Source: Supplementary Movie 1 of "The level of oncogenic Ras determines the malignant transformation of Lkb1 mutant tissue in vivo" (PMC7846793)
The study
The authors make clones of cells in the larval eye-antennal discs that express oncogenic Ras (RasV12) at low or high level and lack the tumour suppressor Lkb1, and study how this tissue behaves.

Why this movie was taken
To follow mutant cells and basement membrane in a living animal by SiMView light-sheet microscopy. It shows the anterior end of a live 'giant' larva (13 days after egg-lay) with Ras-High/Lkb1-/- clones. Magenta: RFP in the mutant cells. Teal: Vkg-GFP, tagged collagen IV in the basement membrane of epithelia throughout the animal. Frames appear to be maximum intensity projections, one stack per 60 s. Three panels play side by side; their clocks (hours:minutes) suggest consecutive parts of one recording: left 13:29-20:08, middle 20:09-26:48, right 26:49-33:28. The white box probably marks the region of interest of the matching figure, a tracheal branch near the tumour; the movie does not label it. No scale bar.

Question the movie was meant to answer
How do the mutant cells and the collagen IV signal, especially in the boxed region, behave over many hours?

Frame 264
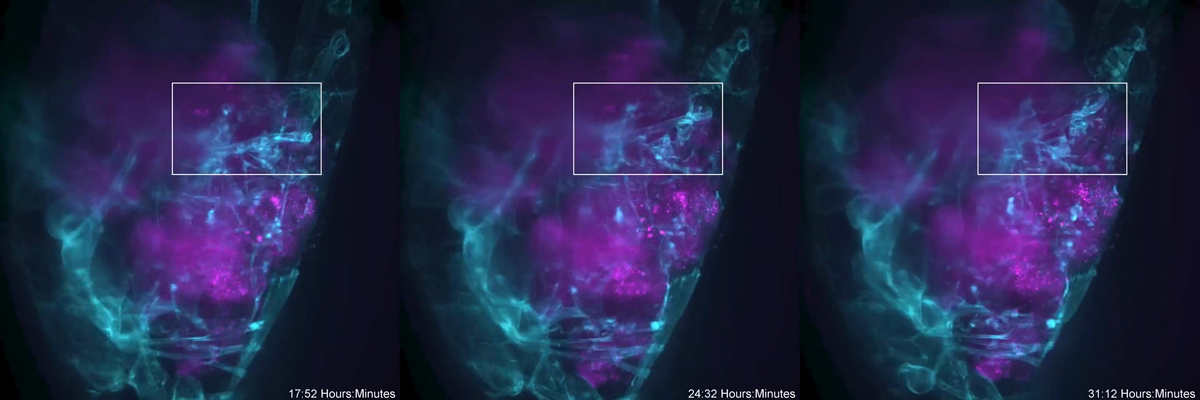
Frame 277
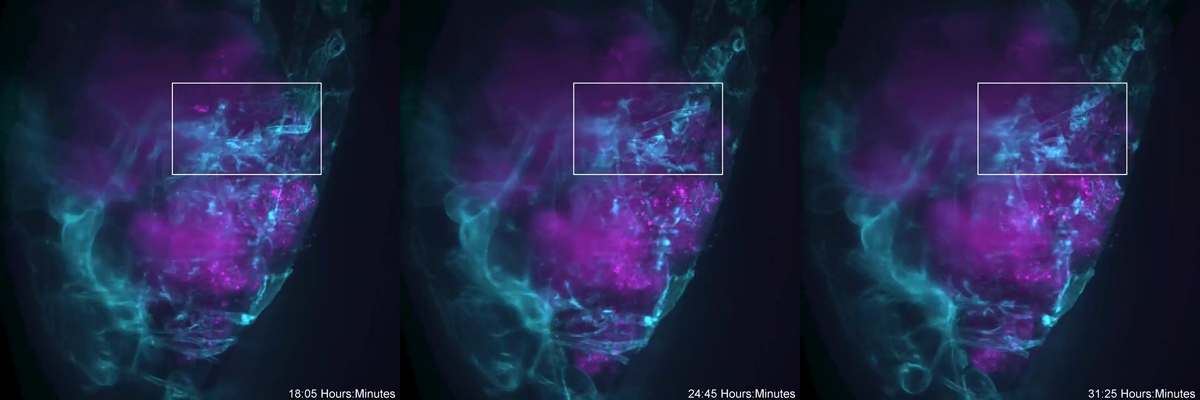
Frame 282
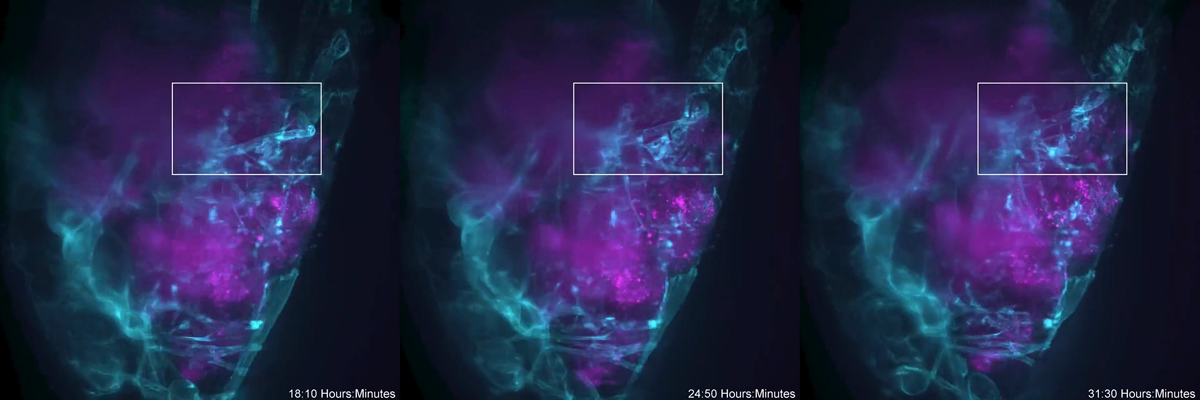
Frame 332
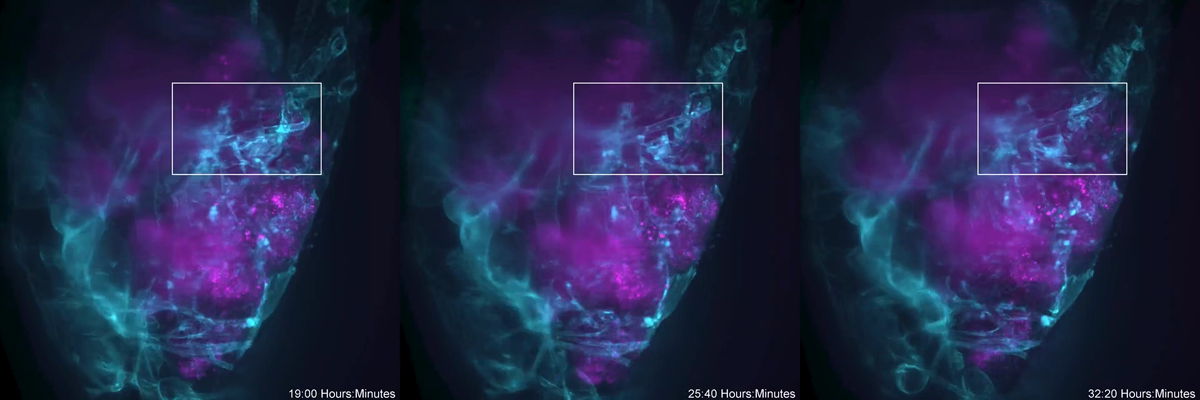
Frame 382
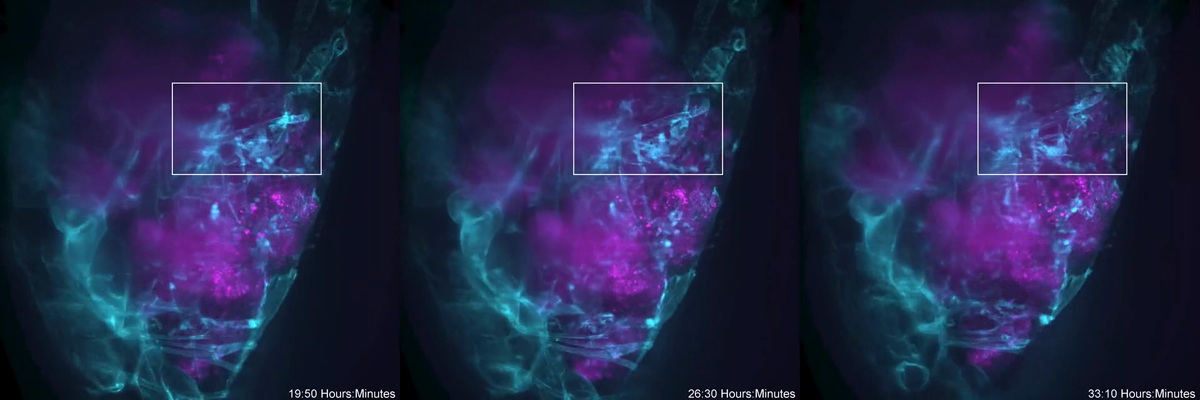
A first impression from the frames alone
The collagen IV sheath of the boxed branch fails within one minute and does not recover. Seen: the broad Vkg-GFP tube that straightened and splayed reversibly for almost five hours becomes a frayed stub between 18:20 and 18:21, during a strong head retraction. A thin pale tube spans the gap inward, and the smooth link to the trunk is gone. Re-extension at 18:22 does not restore it, and no later panel shows it again. Known: collagen IV is crosslinked, so a lasting change in one minute is too fast for ordinary turnover. Inference: ordinary muscle load tore or slipped a sheath that may already have been weak. Basement membrane next to a tumour would then fail like a fatigued material, with slow weakening followed by sudden rupture under the animal's own movement. A lasting twist of the branch is the main alternative.

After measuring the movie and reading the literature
Collagen-coated airway beside tumour changes abruptly
In one living fly larva with a tumour, a collagen-coated airway branch that the authors describe as gradually broken down changes shape abruptly and for good between two frames a minute apart, during a body movement, while most of its collagen signal remains, as if a stretched attachment had let go.

What cannot be tested comes first. This is one event, in one branch of one larva, seen only as projections, with no tumour-free control. Whether material tore, and whether the tumour weakened it, is unknown.

What is seen is firm. The paper says that collagen IV on tracheal branches near the tumour breaks down over time. In its movie, the largest change takes one minute. Until 18:20 a bright branch bends at an elbow into a smooth sheet along the trunk. At 18:21 the sheet is gone, bright material is bunched round the tube and a thin tube is exposed further inward. A template of the earlier branch matches at 0.87 before and 0.54 after, and never above 0.63 in the next 15 hours. No other step tested on this branch comes near it (0.353; 95th percentile 0.079). The change is local and persists in three of three pose-matched pairs. After correction for posture, the bright end of the branch lies 15 pixels further in and 3 to 6 pixels higher; some of the first figure may be dimming.

The collagen is mostly rearranged, not removed: signal in the box falls about 5%. A short lined tube persists, joined by strands in frame 322, so complete failure is too strong a description. The tumour moves the other way by only 2.5 pixels once posture is removed; the raw 7 pixels misled. The upstream trunk smooths before and pleats after, with turning points compatible with the event (intervals 250-304 and 286-322), but a control region turns too, at frame 360.

I favour a stretched attachment letting go (about 60%) over a lasting twist (30%). Fatigue is not established. Larger posture excursions at frames 73 and 134, and 12 larger frame-to-frame movements, passed without such damage; weakening fits, but so does chance. The larva was chilled and glued with its mouthparts extended, so mounting may have supplied the stretch.

Fig. 4a gives 0 and 48 h, Fig. 4b samples every 2 h, and Fig. 3c shows fixed discs; none shows this step. The nearest work I opened finds embryonic tracheae tethered to matrix under tension, recoiling when cut and wavy when the matrix is weakened. What remains new is a spontaneous, abrupt, lasting change beside a tumour, in one animal. The original stacks of that minute, the second larva and tumour-free giant larvae would decide.

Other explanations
1. Lasting twist, rotation or snap-through without rupture, about 30%. For: projections only; a Vkg-lined tube and strands persist; signal is preserved. Against: smooth trunk sheet and a second strand disappear together, the trunk later pleats, no reversion in 15 h of movement.
2. Whole-larva or organ shift in projection, about 7%. For: most of the raw tumour shift is posture, and strand loss could be overlap. Against: step is local, and pose-matched and pose-regressed data keep it.
3. Proteolysis alone completing in that minute, about 2%. Against: one-minute step with about 5% signal change. Proteolysis as prior weakening remains open.
4. Splice or display artefact, about 1%. Against: continuous clock, no duplicates, distant tissue continuous.
Within the main reading, single overload of a glue-stretched larva explains the data as well as fatigue.

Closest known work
Nearest: PMC13260368 (opened in passages): embryonic tracheal trunk protrusions adhere to shared ECM, are under tension and recoil when laser-cut; weakening ECM (Mmp overexpression) or adhesion gives a 'wavy trunk'. Same tension logic; differs in embryo, no tumour, experimental cut. Left as new: a spontaneous one-minute, lasting change of a larval tracheal collagen sheath beside a tumour, in one animal.
PMC7846793 (source, opened in passages): same branch; described as degradation over time.
PMC4357021 (opened in passages): RasV12 tumour cells co-opt and enter tracheal walls; MMP1 up in tumours; no live rupture in the passages read.
PMC9498339 (opened in passages): cancer spheroids perforate basement membrane; cites force-driven breaching in C. elegans; force comes from cells.
PMC6795481 (opened in passages): tracheal MMP1 remodels collagen IV; cites MMP1 in larval tracheal growth.
PMC10694668 (opened in passages): collagen IV gives tensile strength.

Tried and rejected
Duplicate or splice test: nothing found. Posture as full explanation: rejected by pose-matched pairs and regression. Comparable steps elsewhere or at other times: none. Loss of collagen at the step: only about 5%. Tumour recoil of +7 px: withdrawn, mostly posture, +2.5 px remains. Unusual movement as sole cause: rejected, larger ones occurred earlier. Trunk texture as proof of tension: kept only as suggestive. Spot tracking in a check hit its search limits; first tile map gave no output and was rerun; right cuticle region crosses a panel-dependent edge and was discarded.

